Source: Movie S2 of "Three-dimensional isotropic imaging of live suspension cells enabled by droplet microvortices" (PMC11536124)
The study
The authors enclose single live, nonadherent cells in water-in-oil droplets, hold the droplets in an array of circular microwell traps in a PDMS chip, and perfuse oil past them. The aim is to image suspended cells in 3D without fixing them or attaching them to a surface.

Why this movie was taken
It is part of the basic description of how encapsulated cells behave under different external oil flow rates. It shows one K562 cell (human myelogenous leukaemia line) in one trapped droplet, with oil flowing outside at 10 µL per min; a companion movie uses 2 µL per min. Droplets are about 65 to 71 µm across and contain buffered saline with 16% Optiprep. The view is a single brightfield panel, with no fluorescent marker; grey levels are optical contrast only. The small round body is the cell, inside the large circular outline of the droplet and trap; the paper does not say which edge is which. Scale bar 20 µm. No clock is printed and the frame interval is not stated.

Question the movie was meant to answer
What, if anything, do the cell's position, orientation and appearance do inside the droplet at this oil flow rate?

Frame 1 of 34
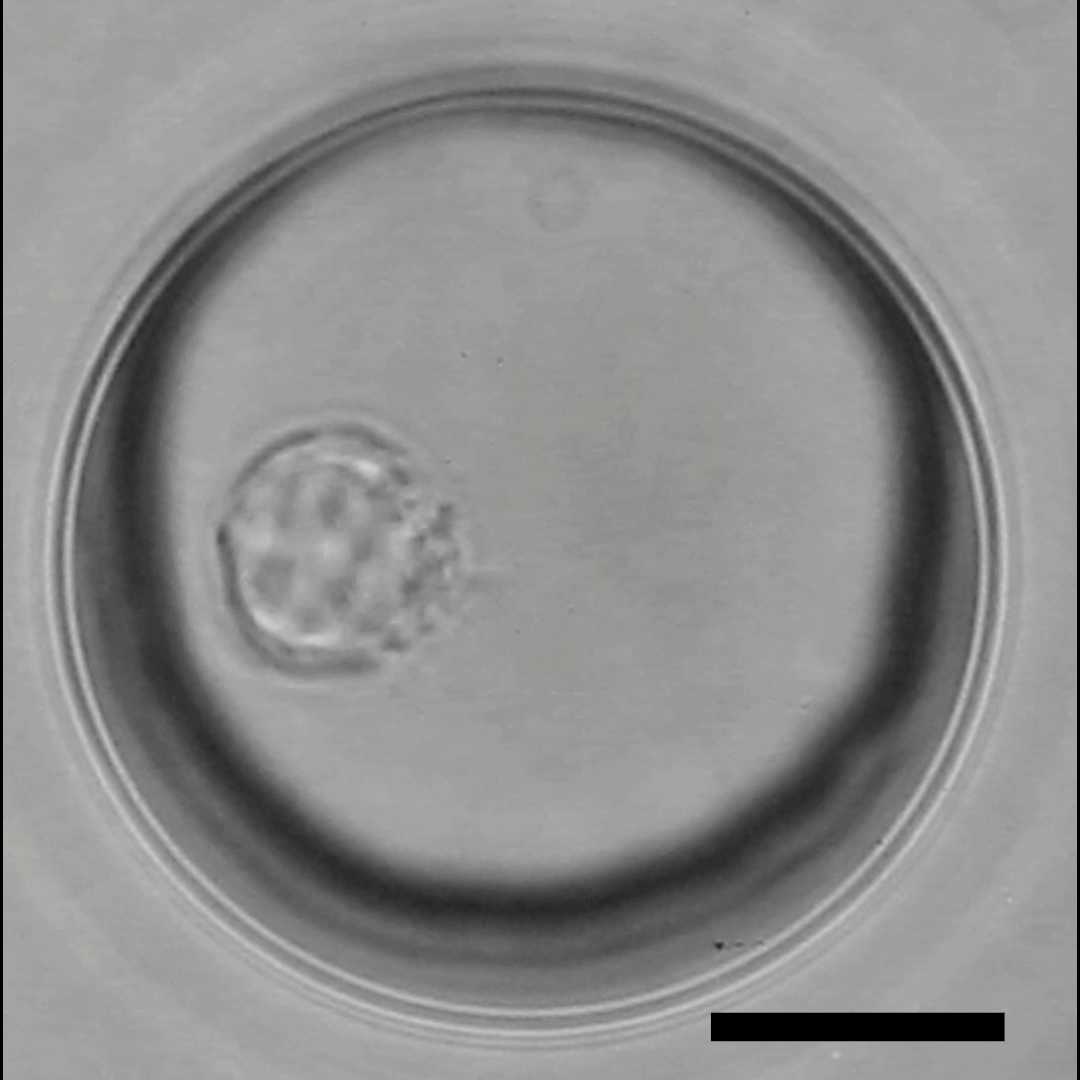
A single K562 leukaemia cell is suspended in a trapped aqueous droplet, with no substrate to grip. K562 cells normally grow in suspension, so roundness is expected: cortical actomyosin tension and membrane hold the body near-spherical around a large nucleus. The 16% Optiprep raises the density of the saline, probably to slow the cell's sinking. Oil passing outside can drag on the droplet interface, and viscosity can carry that motion inward as recirculation; surfactant, if present, could stiffen the interface and weaken this coupling. The experiment asks whether flow at 10 µL per min carries or turns the cell, and whether the cell itself changes.

At the start the cell is intact, about 16–17 µm across, and sits well off-centre, near one side of the droplet. It is clearly polarised: most of its margin is smooth, while the pole facing the droplet centre is rough and granular. That pole could be a cluster of small blebs or surface folds, or organelles crowded beside an eccentric nucleus; brightfield cannot separate these. The mottled interior probably includes nucleus and nucleoli. Whatever its origin, the rough pole is a built-in landmark for rotation. One frame cannot show whether the cell is moving, nor do its smooth contours prove viability.

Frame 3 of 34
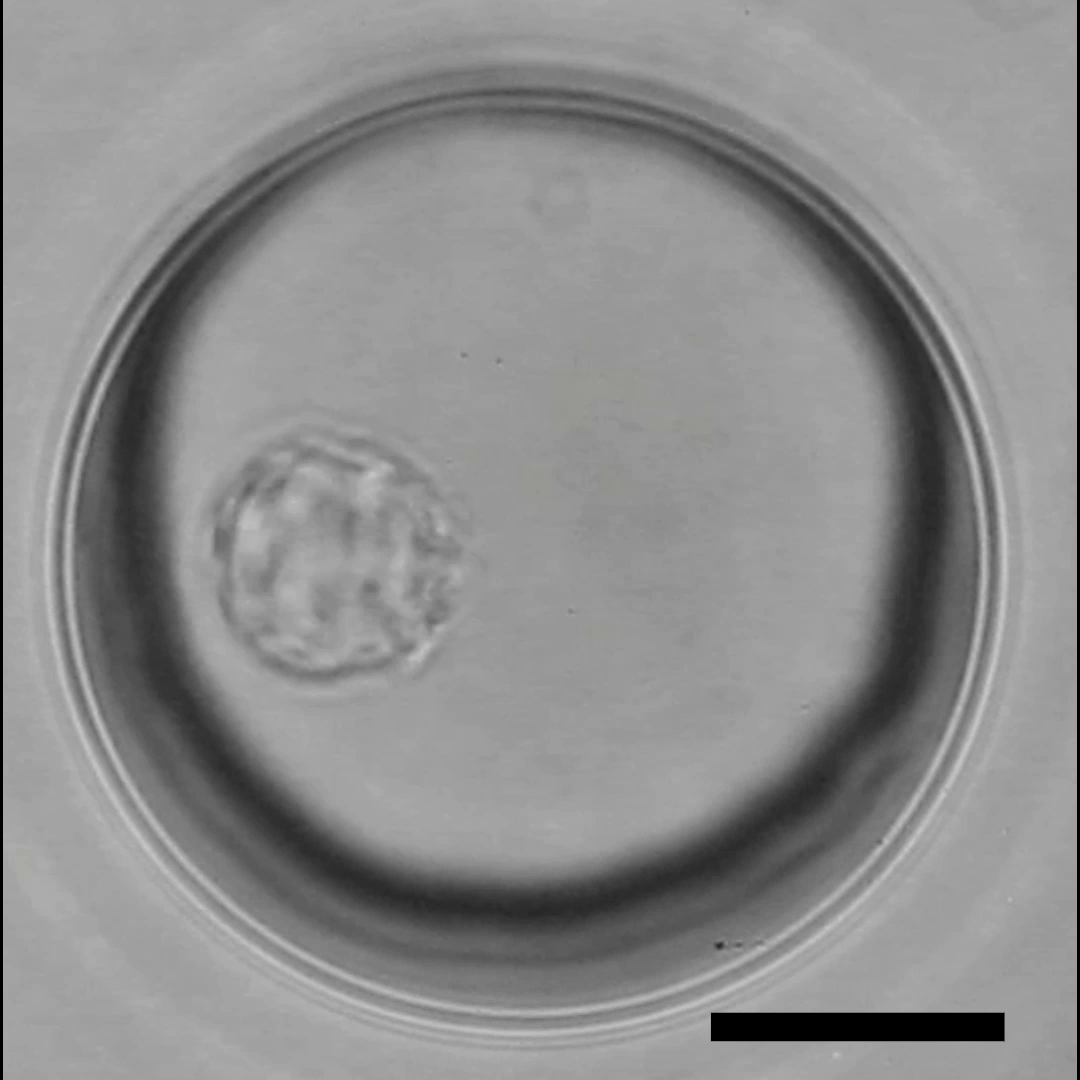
The cell is probably turning almost on the spot. Its centre has barely shifted and it keeps its size and off-centre place near the droplet edge, yet the mottled interior differs in each successive frame, and the smooth margin facing the droplet edge now looks folded or double. The granular pole still faces the droplet centre, though it is narrower and less rugged. A turn within the image plane would have carried that pole around the outline, so the cell more likely rolls out of plane, perhaps about an axis running near the pole, bringing new nuclear and cytoplasmic regions into focus.

Shear from recirculating fluid could supply the torque; a suspended cell has nothing to crawl on. The steady trap edges argue against a stage or focus shift, but a small vertical movement of the cell, or active reshaping of its cortex and organelles, remains possible. With no frame interval and no feature clearly followed across the cell, neither speed nor direction can be given.

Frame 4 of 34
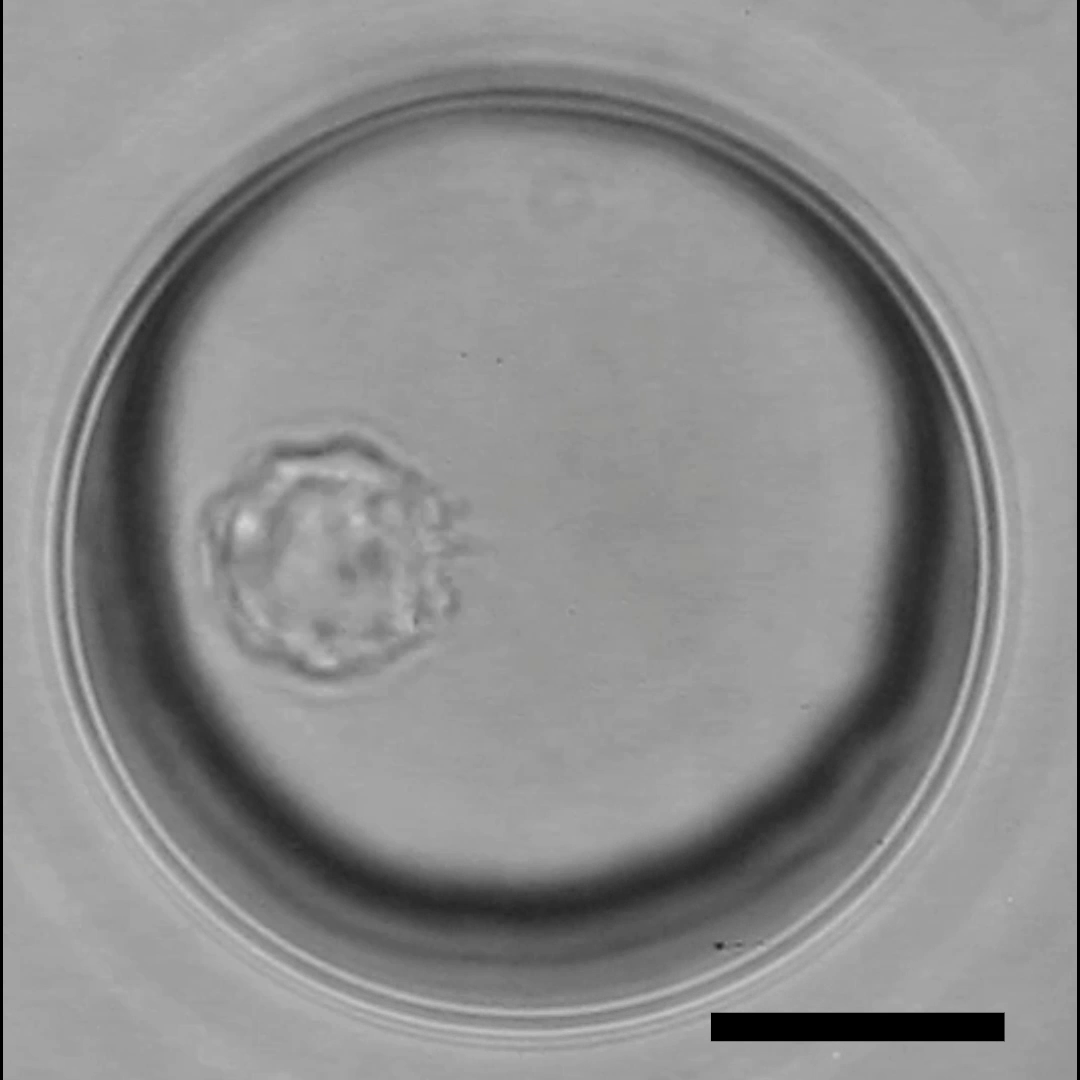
The cell is probably still rolling out of plane while staying in place. Its centre and roughly 17 µm diameter hardly change, but its optical section is different again: much of the formerly smooth margin is now broadly scalloped, and a curved inner boundary has appeared beneath it. That boundary could be the edge of the nucleus, with the darker spots inside it perhaps nucleoli, though unstained brightfield cannot confirm either.

The rough pole still faces the droplet centre, which fits a roll axis passing near it. It now shows fine projections reaching into the saline, so at least part of its roughness is real membrane relief, such as small protrusions or blebs, rather than only crowded organelles.

The scalloping could be surface folds turned into profile, or cortical actomyosin actively reshaping the membrane. A pole that keeps its direction leaves reshaping plausible; the same folds returning later would favour rotation.

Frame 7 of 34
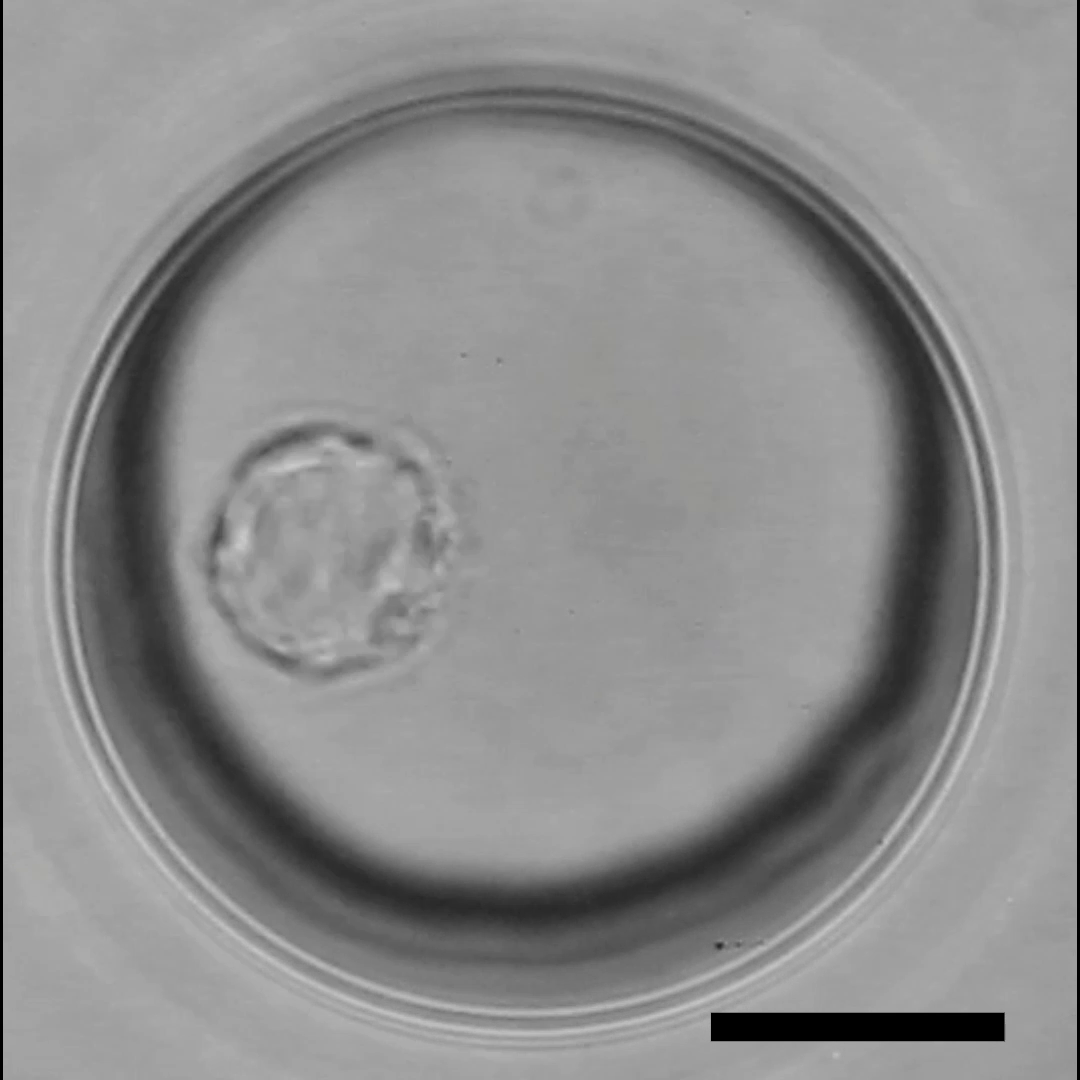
The cell most likely keeps rolling about an axis that runs close to the rough pole and the opposite margin. Features near those two ends persist: the granular pole still faces the droplet centre, and a bright spot stays beneath the margin facing the droplet edge, where it has slid about 1 µm along the margin since frame 4. Between them, the nuclear and cytoplasmic mottling changes in every frame, as expected if that region is swept through focus. The spot could be a refractile organelle or fold, or simply light focused by the cell, but its gradual movement is what a structure slightly off the roll axis would show.

The scalloping was brief. It had largely gone one frame later, and the outline is now smooth and rounder, with the diameter still about 16–17 µm. Folds rolling out of profile would explain this, although cortical tension smoothing the membrane could too. The polar projections are fainter, and a dark granular cluster shows beside the pole, which may be wobbling or tilted from the axis. The cell's centre has hardly moved, so there is turning without transport around the droplet.

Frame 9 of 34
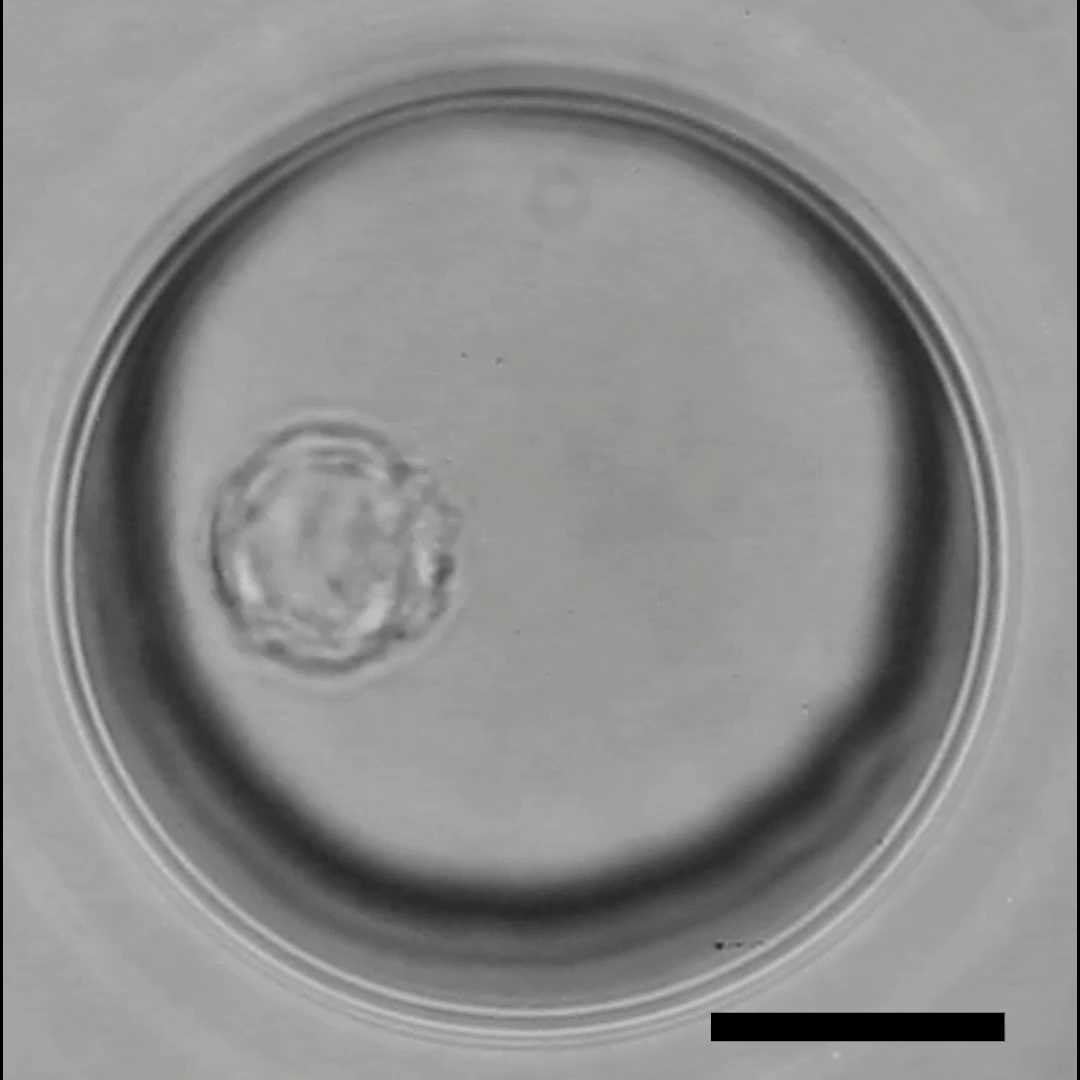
The cell is probably still rolling in place, and this section shows its polarity most clearly. A curved boundary now separates a large, fairly smooth interior from a granular cap at the rough pole, with shallow notches where the cap meets the rounder body. An eccentric nucleus with organelle-rich cytoplasm and blebs or folds gathered at one pole would look like this, though without a nuclear stain the boundary could also be a membrane fold.

The dark cluster beside the pole was gone one frame later, and the cap came into view the frame after; rotation through focus explains such turnover more simply than the cell rebuilding its cytoplasm each time. An inner boundary and mild scalloping have returned, but the section as a whole does not resemble frame 4, so this is another face of the cell rather than a completed turn. The bright spot near the droplet edge has slid about 3 µm along the margin in two frames, the same way as before. If it is one structure, it lies off the roll axis and is being carried round, so the pole-to-pole line probably wobbles about that axis. The cell's centre and size barely change.

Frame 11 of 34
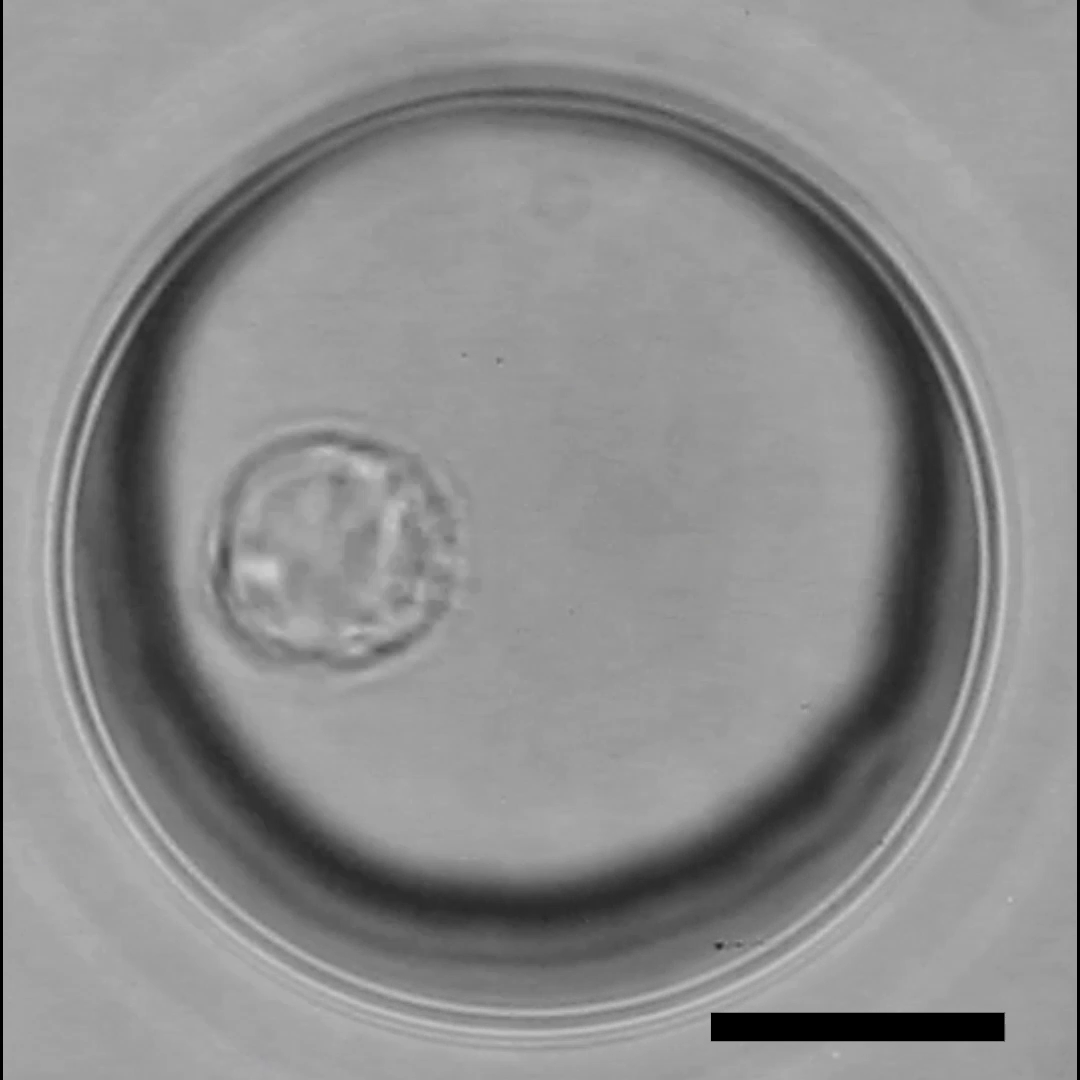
The cell is probably still rolling about an axis near its poles, carrying the side of its granular cap through the focal plane and out again. The notch beside the cap first deepened, on one side only, with a dark streak inside the cap. One frame later the notch had gone and the outline was nearly circular, leaving a bright curved line between body and cap and a faint granular fringe. A one-sided cleft turning out of profile explains this well, though a bleb-like bulge pulled back by cortical contraction could look similar.

This is the second time an uneven outline has given way to a smooth one, five or six frames after the first. The sections themselves do not match those of frames 4 to 6, however, so different parts of the surface are passing and no full turn has been shown yet. The bright spot opposite the cap persists in every frame and has now moved about 1.5 µm inward from the margin, as expected of a structure being carried around a nearby axis. The cell still shows no net transport or clear size change.

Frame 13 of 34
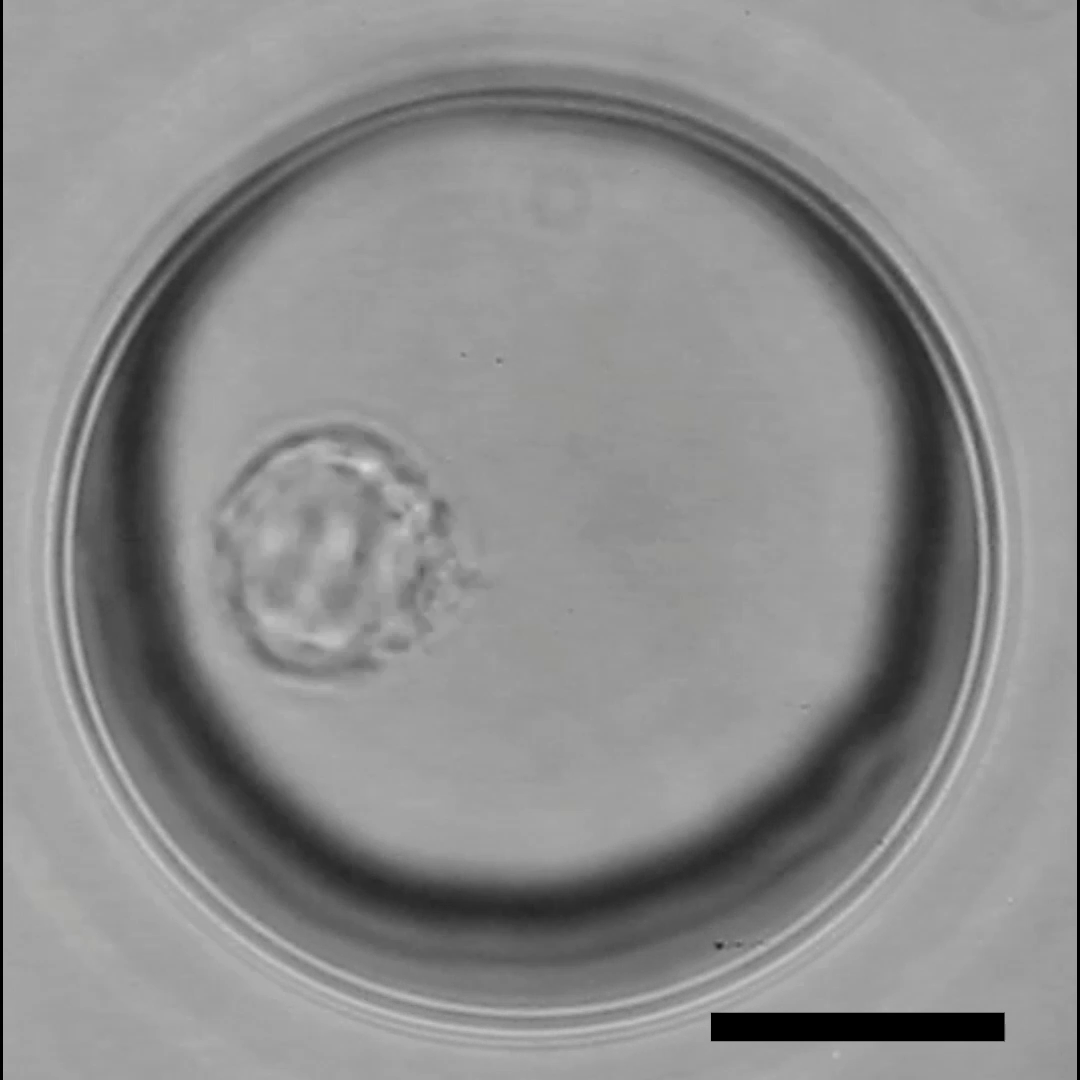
The cell has probably completed its first visible turn: this section, with its broad ragged pole, mottled interior and smooth opposite body, closely repeats the view at frame 1, twelve frames earlier. On the way, the faint fringe at the pole became a row of dark granules and fine projections one frame later. A tuft now reaches about 2 µm into the saline. Surface and interior returning together at the same pole fit a lasting membrane specialisation, such as clustered microvilli or small blebs, that rotation hides and reveals. Fresh blebbing driven by cortical contraction could make the pole look similar but would not restore the interior, although I cannot match individual projections.

The bright spot opposite the cap moved inward, dimmed and is no longer identifiable, while paired bright patches lie deeper in the cell. It had travelled along one side of the cell for about eight frames, so it was probably carried out of focus by the turn. One match cannot yet establish a period. The body stays about 16–17 µm wide and in place, so there is still no transport around the droplet.

